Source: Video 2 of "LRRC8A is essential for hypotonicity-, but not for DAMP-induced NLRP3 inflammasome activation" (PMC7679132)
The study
The authors use drugs and a conditional mouse knockout to ask what chloride channels do in cell volume control and in activation of the NLRP3 inflammasome in mouse macrophages. LRRC8A is a subunit of the volume-regulated anion channel (VRAC), a chloride channel.

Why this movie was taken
It is part of the functional test of the knockout. The cells are primary bone-marrow-derived macrophages from Lrrc8a fl/fl mice carrying Cx3cr1-cre (Lrrc8a KO); a companion movie, Video 1, shows wild-type littermate cells. Single panel, phase contrast, no fluorescent marker. Cells were in isotonic buffer (340 mOsm/kg) for 5 min, then diluted to a hypotonic solution (117 mOsm/kg) for the rest of the recording. One image per minute; the printed clock runs from 0 to 29 min. The frames do not mark the dilution; it is probably about 5 min on this clock, but this is not stated outright. Scale bar 20 µm.

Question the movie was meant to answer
How do the size and shape of macrophages lacking LRRC8A change over time when the surrounding solution is made hypotonic?

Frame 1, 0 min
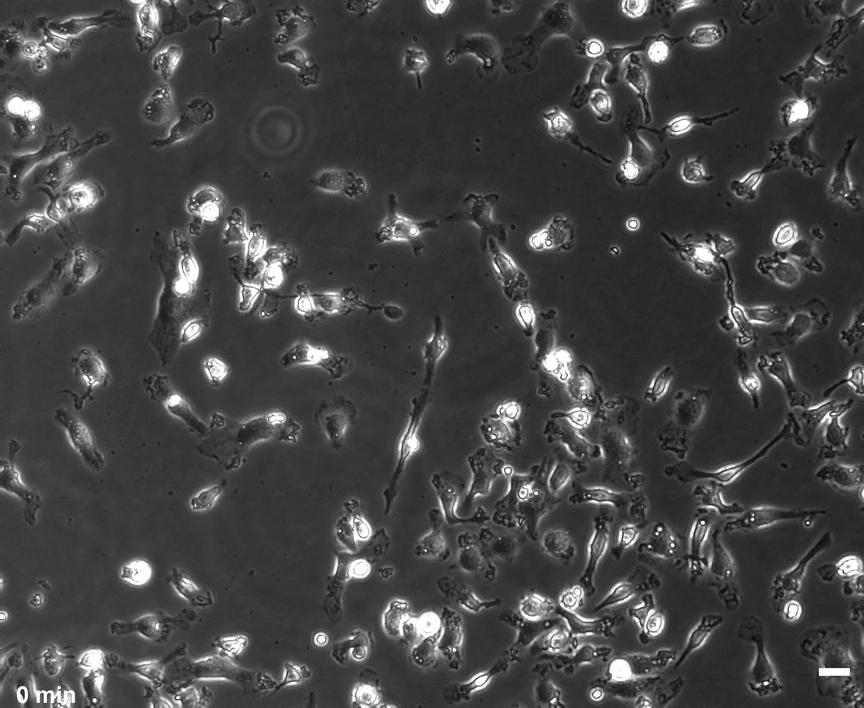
These bone-marrow-derived macrophages are at rest in what should still be isotonic buffer, with water balanced across their membranes. Many are well spread and polarised, from long bipolar spindles to broad, flat cells with irregular, ruffled margins, as expected of adherent macrophages whose actin cytoskeleton drives protrusion and surface sampling. Thin, spread regions look dark in phase contrast, while thick or rounded bodies are bright and haloed; the brightest round cells are probably loosely attached, or in some cases dying. No general swelling is evident, so cells lacking LRRC8A can still adopt ordinary macrophage shapes at rest.

The dilution to come will cut external osmolarity about threefold, so water should enter and the cells swell within minutes, using slack in membrane folds and ruffles. In other mammalian cells, swelling opens VRAC, assembled from LRRC8A with other LRRC8 subunits; chloride and organic osmolytes leave, potassium exits through its own channels, and water follows, bringing volume back down. This is regulatory volume decrease. Without the essential LRRC8A subunit, the prediction is that swelling proceeds but recovery fails. The test is therefore whether these cells stay enlarged, and only comparison with the wild-type movie can assign that to the missing channel.

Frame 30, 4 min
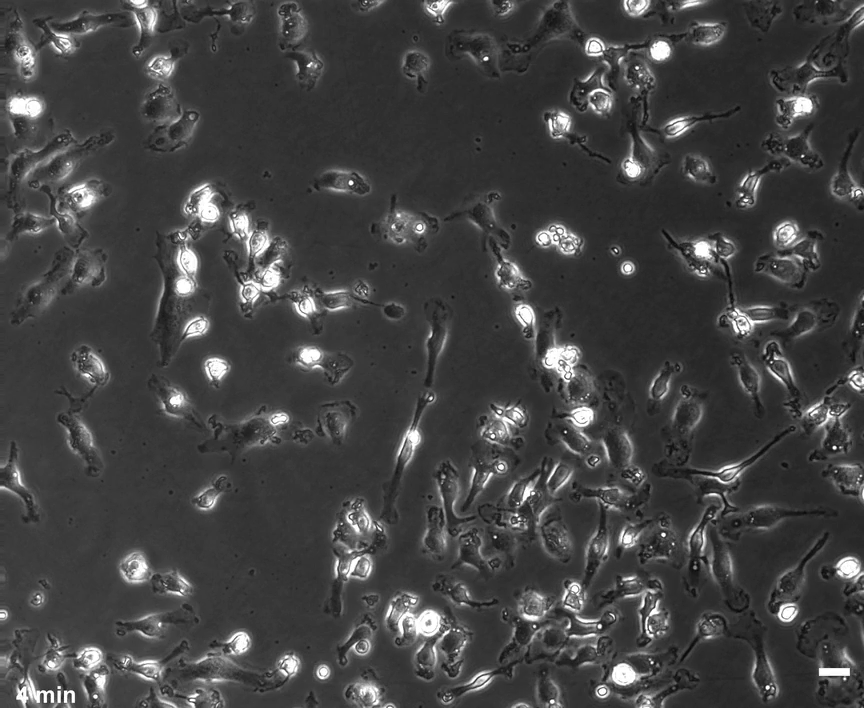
The macrophages are still in volume balance, and what changes is their shape: the actin cytoskeleton keeps remodelling margins while cell bodies stay about the same size. Ruffles shift along the edges of the crowded cells, and the stellate cell near the centre flattens, its bright, thick body becoming broader and darker. Such changes redistribute cytoplasm and differ from cell to cell, whereas osmotic swelling should enlarge nearly all cells together. This fits cells still in isotonic buffer and gives a baseline: active motility without net volume gain, so LRRC8A is not needed for this short-term remodelling.

The apparent long spindle proves to be two cells lying end to end: a gap opens between their processes by 1 min and stays open, and a small ruffle works at the facing tip of the lower cell.

A few cells behave differently. One right of centre becomes a cluster of bright, rounded lobes, and a bright cell in the nearby chain also turns lobed. This is probably blebbing, perhaps of dying cells, with membrane bulging where it detaches from the cortex. Being so isolated, it does not indicate a hypotonic response.

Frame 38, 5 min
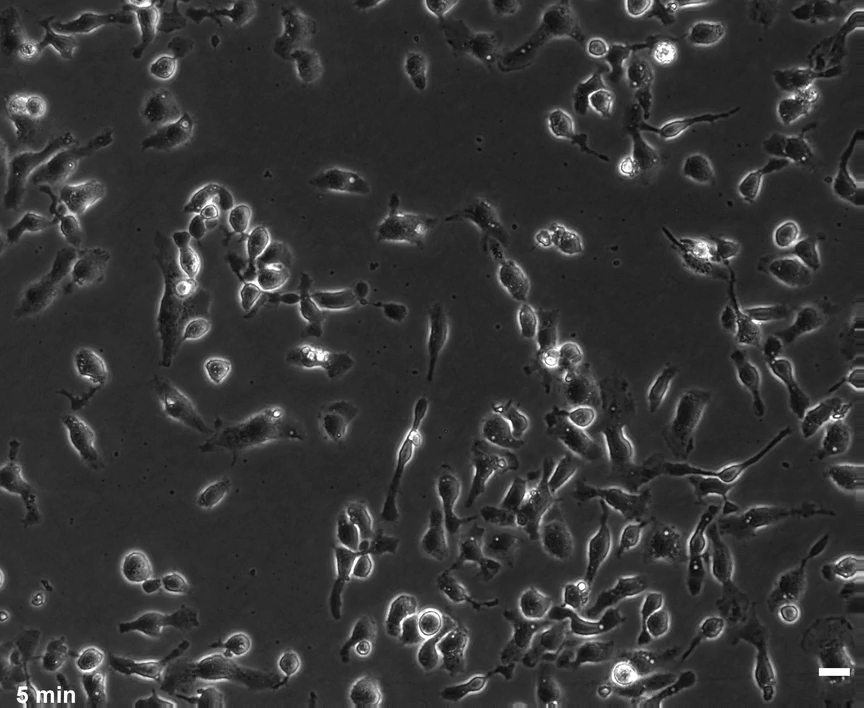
The hypotonic challenge has almost certainly begun: within one minute, nearly all the macrophages change together. Water is probably entering down the new osmotic gradient faster than the cells can shed solute. Ruffled, knobbly margins become smooth and convex, and many bodies look fuller, including those in the chain and the isolated cells beside it. This suggests that folded membrane is being drawn out to cover the larger volume, so swelling needs little new surface yet. Bodies also lose much of their phase brightness, as expected if water dilutes the cytoplasm, though a focus shift could contribute. Wild-type cells smooth and dim at the same minute in the companion movie, which supports dilution as the shared cause.

Long processes persist, so adhesion and cytoskeleton still constrain the swelling, but the upper process of the lower spindle already swells into a club on a narrow neck.

The lobed chain cell becomes smooth, rounded spheres. Swelling alone could do this, so it says little about whether the cell is dying.

Swelling without LRRC8A is expected, since VRAC is not the route of water entry; volume recovery remains untested.

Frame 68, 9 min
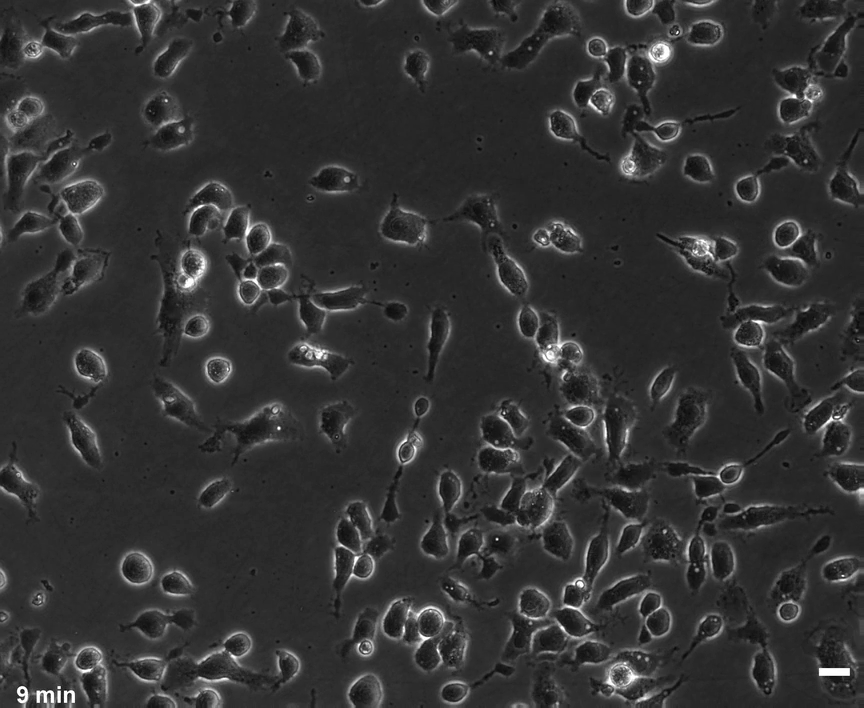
The macrophages keep rounding up and dimming under hypotonic load, with no sign yet of volume recovery. Concave, angular bodies become smooth ovals or domes: a two-lobed cell at lower left merges into one oval, and a cell in the crowded cluster bulges into a dome. Water entry probably raises internal pressure while folds and ruffles are used up, pushing cells toward shapes that hold more volume per membrane area.

Long processes respond differently. By 7 min the lower spindle has narrowed into swollen beads joined by thin threads, and the branched cell at right draws its cytoplasm into an oval body while its arm thins. This resembles pearling, in which membrane tension overcomes a weakened actin cortex, though active retraction could contribute. Fine spikes around some broad cells are probably retraction fibres still holding to the substrate.

Rounding can shrink a cell's footprint while its volume grows, so smaller outlines here are not evidence of regulatory volume decrease. Phase brightness is the more useful sign, and here the paths have parted: by 9 min wild-type cells in the companion movie have regained about half of the bright area they lost and are ruffling again, whereas these cells are still losing theirs.

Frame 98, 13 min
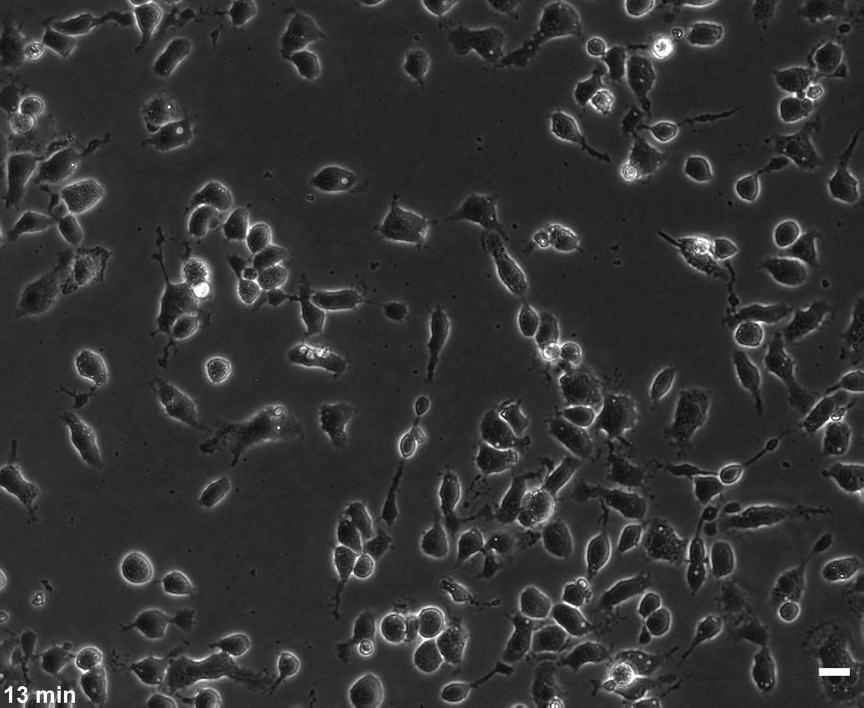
The macrophages have mostly reached a plateau: about eight minutes into the probable hypotonic exposure, most keep the smooth, rounded outlines they had at 9 min, and phase brightness has stopped falling. Water entry has probably slowed as the cytoplasm approaches osmotic balance with the bath, leaving the cells enlarged. Wild-type cells have regained most of their brightness and their ruffles by now, so the plateau fits failed regulatory volume decrease without LRRC8A. A flat image does not report height, however, and slow volume loss could go unseen.

A minority of cells are still rounding up. The long, flat cell at left draws in its ends toward a more compact body with thin trailing processes, mostly after 11 min; an elongated cell in the central crowd becomes a broad, rounded one, and another, in the lower cluster, becomes a sphere. The round dome in the crowd draws in, losing roughly a quarter of its outline area. Flatter cells probably hold more spare membrane and adhesion, so they yield later, though ordinary contraction could contribute.

One of the left-hand pair goes the other way and regains a knobbly, ruffled rim, so protrusion can resume without field-wide recovery.

The beaded spindle stays beaded, so its deformation has neither reversed nor advanced to breakage.

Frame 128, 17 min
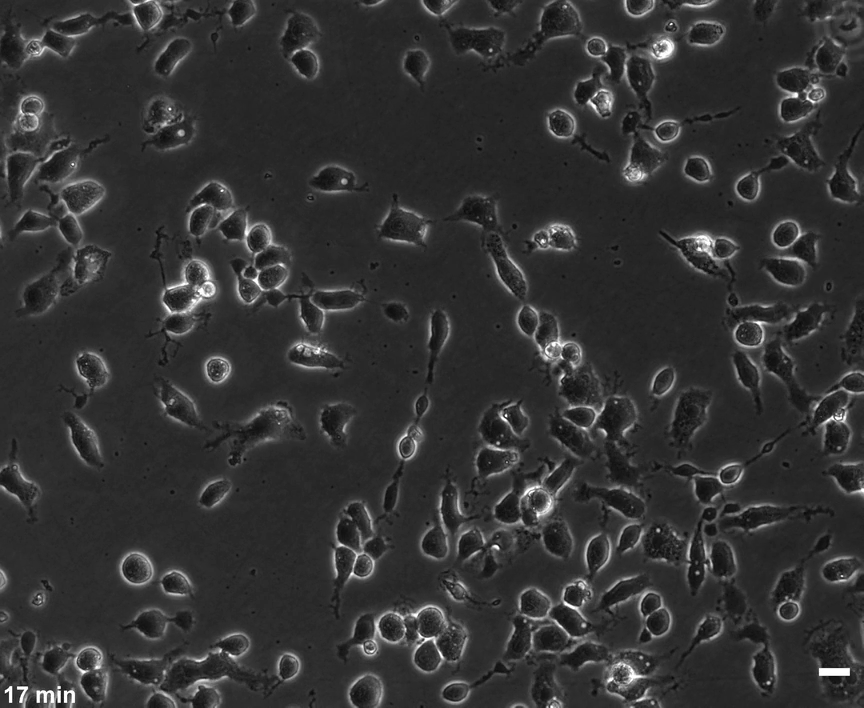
The macrophages mostly hold the smooth shapes of the plateau: about 12 min into the probable hypotonic exposure, the isolated ovals neither shrink nor become ruffled. This extends the period without clear recovery and fits lost VRAC-dependent osmolyte efflux, whereas wild-type cells have regained their pre-dilution brightness by this time. Cells here brighten slightly in one step at 15 min, but equally across the field, so this is more likely refocusing than osmolyte loss.

Some cells yield late. The flat cell beneath the bright round one at left gathers its cytoplasm into one compact, straight-edged body pressed against its oval neighbour, leaving thin, knobbly processes behind. A teardrop cell at upper right rounds into a near-sphere while its tail stays on the substrate, joined at most by a thin strand. The dome in the crowd has shrunk to about half the outline area it had at 9 min and is brighter at its rim, so it is probably losing adhesion and rounding up, though real volume loss is possible. Adhesions probably anchor the processes while tension and pressure round the bodies.

Not every cell is passive. The nearest bead of the beaded cell grows a thin spur toward the spindle above, and the broad, branched cell at left remodels its edge while its rear processes thin. Actin-driven motility therefore probably persists, so these shape changes need not reflect volume change.

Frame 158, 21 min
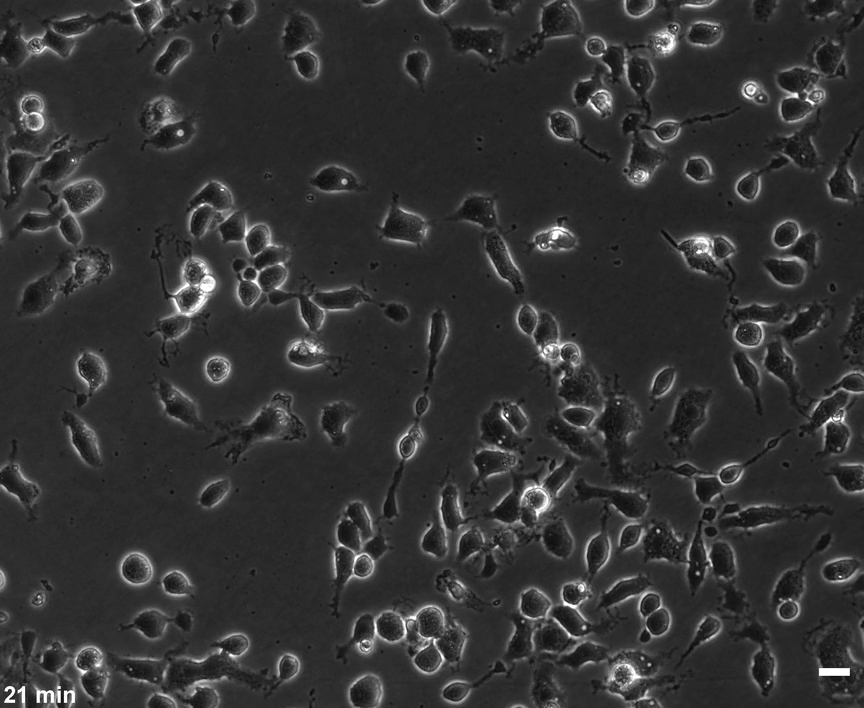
The macrophages remain at the enlarged plateau, about 16 min into the probable hypotonic exposure: most isolated ovals, most packed domes and the beaded spindle keep their shapes and apparent size. Wild-type cells had recovered their brightness and ruffles some minutes earlier in the companion movie, so this persistence fits lost regulatory volume decrease, although volume is inferred here from outlines and brightness alone.

Individual cells still remodel, in both directions. The shrinking dome in the crowd becomes a compact, very bright sphere, probably a cell that has lost most of its hold on the substrate; injury is possible. A bright elongated cell near the middle gathers its body at one end and leaves fine retraction fibres at the other. By contrast, the broad branched cell at left widens its leading end, the already ruffled cell of the left-hand pair keeps reworking its margin, and one in the central crowd flattens and lengthens. Because most neighbours do not follow, this is probably actin-driven spreading rather than volume recovery.

The rounded teardrop cell tapers toward its tail again, so its rounding was partly reversible.

A bright round cell that appears at 18 min at upper right has probably drifted in and settled, rather than swollen there.

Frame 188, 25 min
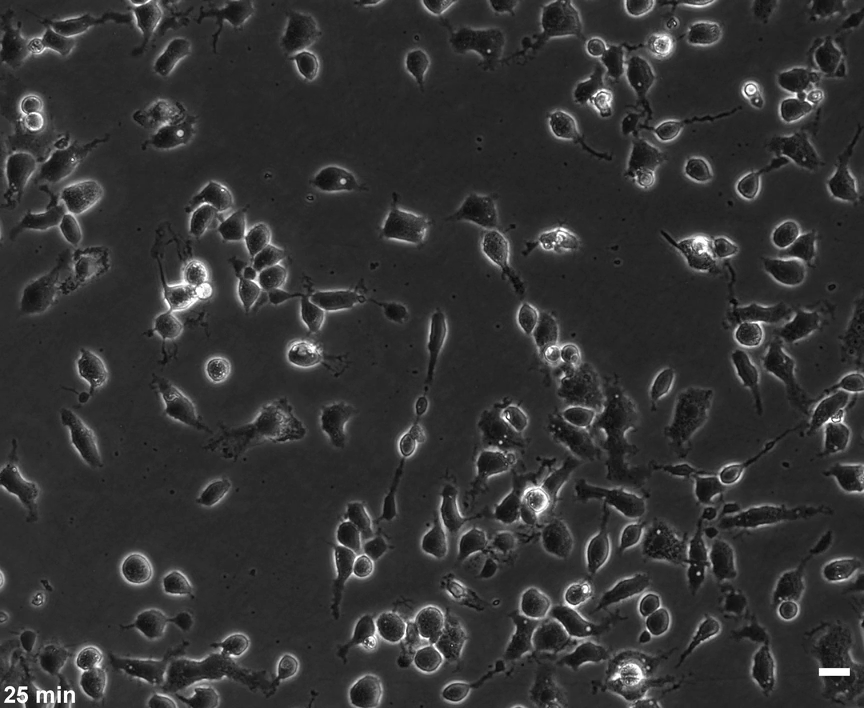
The macrophages still show no collective volume recovery about 20 min into the probable hypotonic exposure: the isolated ovals, packed domes and beaded spindle keep nearly the same outlines and smooth margins. Water and solute fluxes are probably close to balanced at the enlarged volume, which extends the case for failed regulatory volume decrease, with the same limits on height and control.

Late rounding continues in a few cells. The elongated cell above the central chain progressively gathers its cytoplasm into an oval at one end, leaving a thin, knobbly tail. The bright cell near the middle smooths into a compact oval while its retraction fibres stay attached. Tension and internal pressure probably round these bodies against persistent adhesions.

Elsewhere motility continues: the broad branched cell extends a lobe at its leading end, then draws it back into a compact front, and the ruffled cell of the left-hand pair flattens. Such local, reversible changes favour actin remodelling over net volume loss.

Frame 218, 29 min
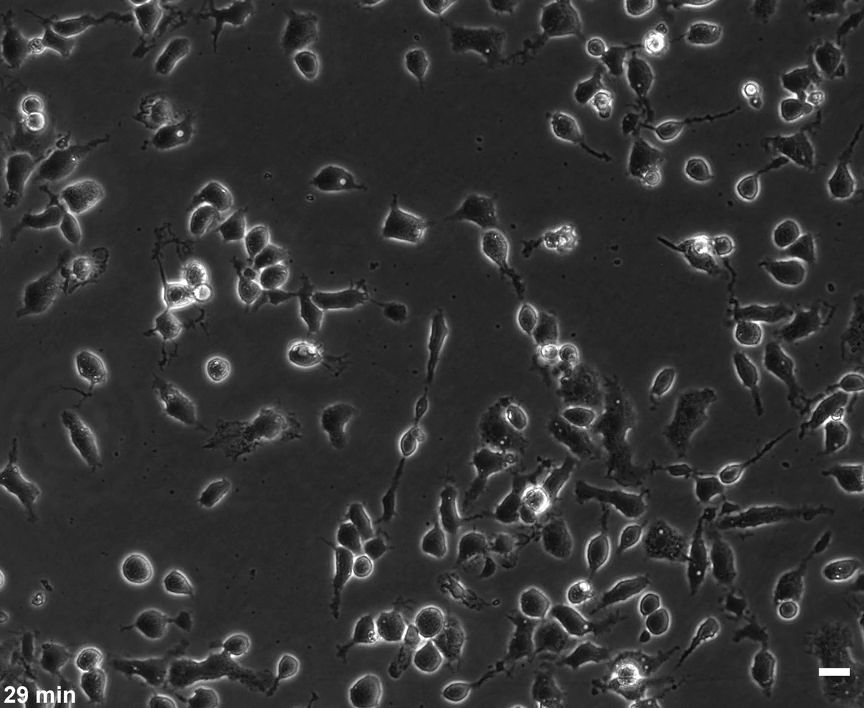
The macrophages end the recording still largely on the enlarged plateau, about 24 min into the probable hypotonic exposure. Most isolated ovals, packed domes and the beaded spindle keep smooth, full outlines, with no shared return to ruffled shapes. Wild-type cells given the same dilution recovered brightness and ruffles within about 10 min, so this persistence fits failed regulatory volume decrease without LRRC8A. Cell height is unseen, however, and phase brightness has crept up a little, so a slow, partial volume loss remains possible. Most cells also stay intact, so the swelling is apparently tolerated.

A few cells still change. The cell right of centre that was already lobed before the dilution draws in its remaining flat end and ends as a cluster of bright lobes, probably blebs where membrane lifts off a weakened cortex; because it was lobed in isotonic buffer, swelling need not be the cause, and injury or early death is possible. At far left, an oval cell absorbs the bead in its tail, leaving a smooth body on a thin, branched thread. The broad branched cell's front contracts to a compact dome while its rear spreads into a ruffled sheet. Meanwhile, a cell in the central crowd extends a process, so actin-driven protrusion probably continues despite the unrecovered volume.

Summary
Macrophage volume follows water, which moves toward the side with more solute. After hypotonic dilution, cells swell until osmotic balance is reached or they shed solute. In other cells, swelling-activated VRAC releases chloride and organic osmolytes (PMC6600467), potassium leaves separately, and water follows.

From 0 to 4 min, the Lrrc8a KO macrophages remodel their ruffled margins without collective swelling. At 5 min, nearly all become smoother, fuller and less phase-bright together, so dilution almost certainly occurs between 4 and 5 min; wild-type cells change at the same minute. Membrane folds probably supply the first extra surface. By 9 min, many bodies are ovals or domes, and some long processes bead. Dimming continues to about 10 to 12 min. From about 13 to 29 min, most cells keep smooth, full outlines without shared recovery, which probably reflects near-balanced water and solute fluxes. Some cells round up late, one dome in the crowd shrinks to a bright sphere, others still move their margins, and a cell that was lobed before dilution ends as a cluster of blebs. Most stay intact, so they apparently tolerate this swelling for about 24 min.

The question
Macrophages lacking LRRC8A swell and smooth within about a minute of the probable dilution (4 to 5 min), round up through 9 to 13 min, and mostly stay enlarged to 29 min. Wild-type cells in the companion movie also smooth and dim at 5 min, but they ruffle again and regain about half of their lost bright area by 9 min and nearly all by 13 to 16 min. Two isolated round wild-type cells lose about 15% and 30% of their outline area by 29 min, while a few isolated KO cells keep theirs within about a tenth. The contrast supports failed regulatory volume decrease and its assignment to the missing channel, with one field of each genotype compared. The answer is clear for shape but only partial for size: cell height is unseen, and rounding can shrink a footprint while volume grows. KO brightness recovers only in part, late, and includes a field-wide step at 15 min that is probably refocusing, so slow, partial volume loss is not excluded.

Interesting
1. Long processes pearl. The lower central spindle and the branched cell at right form beads on thin threads by 7 to 13 min. The spindle keeps its beads to 29 min, while the bead on the right cell's long arm thins out. Membrane tension may exceed what a weakened cortex can resist. The beading is clear; the cause is moderately likely, and a role for LRRC8A is uncertain because a few wild-type processes also look beaded at 29 min. Test it by imaging F-actin, measuring tension with a tension-reporting dye, and stabilising actin.

2. Cells yield at different times. Most change by 9 min, but some well-spread cells round only after 11 min. Spare membrane, adhesion strength or ordinary contraction could set the delay. Confidence in a mechanism is low. Test whether initial spread area predicts timing, then alter adhesion or inhibit myosin II.

3. Margins still move in swollen cells: one of the left-hand pair is ruffled again by 13 min, and the broad branched cell at left widens and contracts its front between 17 and 29 min. Actin-driven motility probably persists without evident volume recovery. In several other cell lines, loss of LRRC8A did not slow migration (PMC6600467). I am fairly confident of the movement, less of its driver. Test with live actin imaging, Arp2/3 inhibition and simultaneous three-dimensional volume measurement.

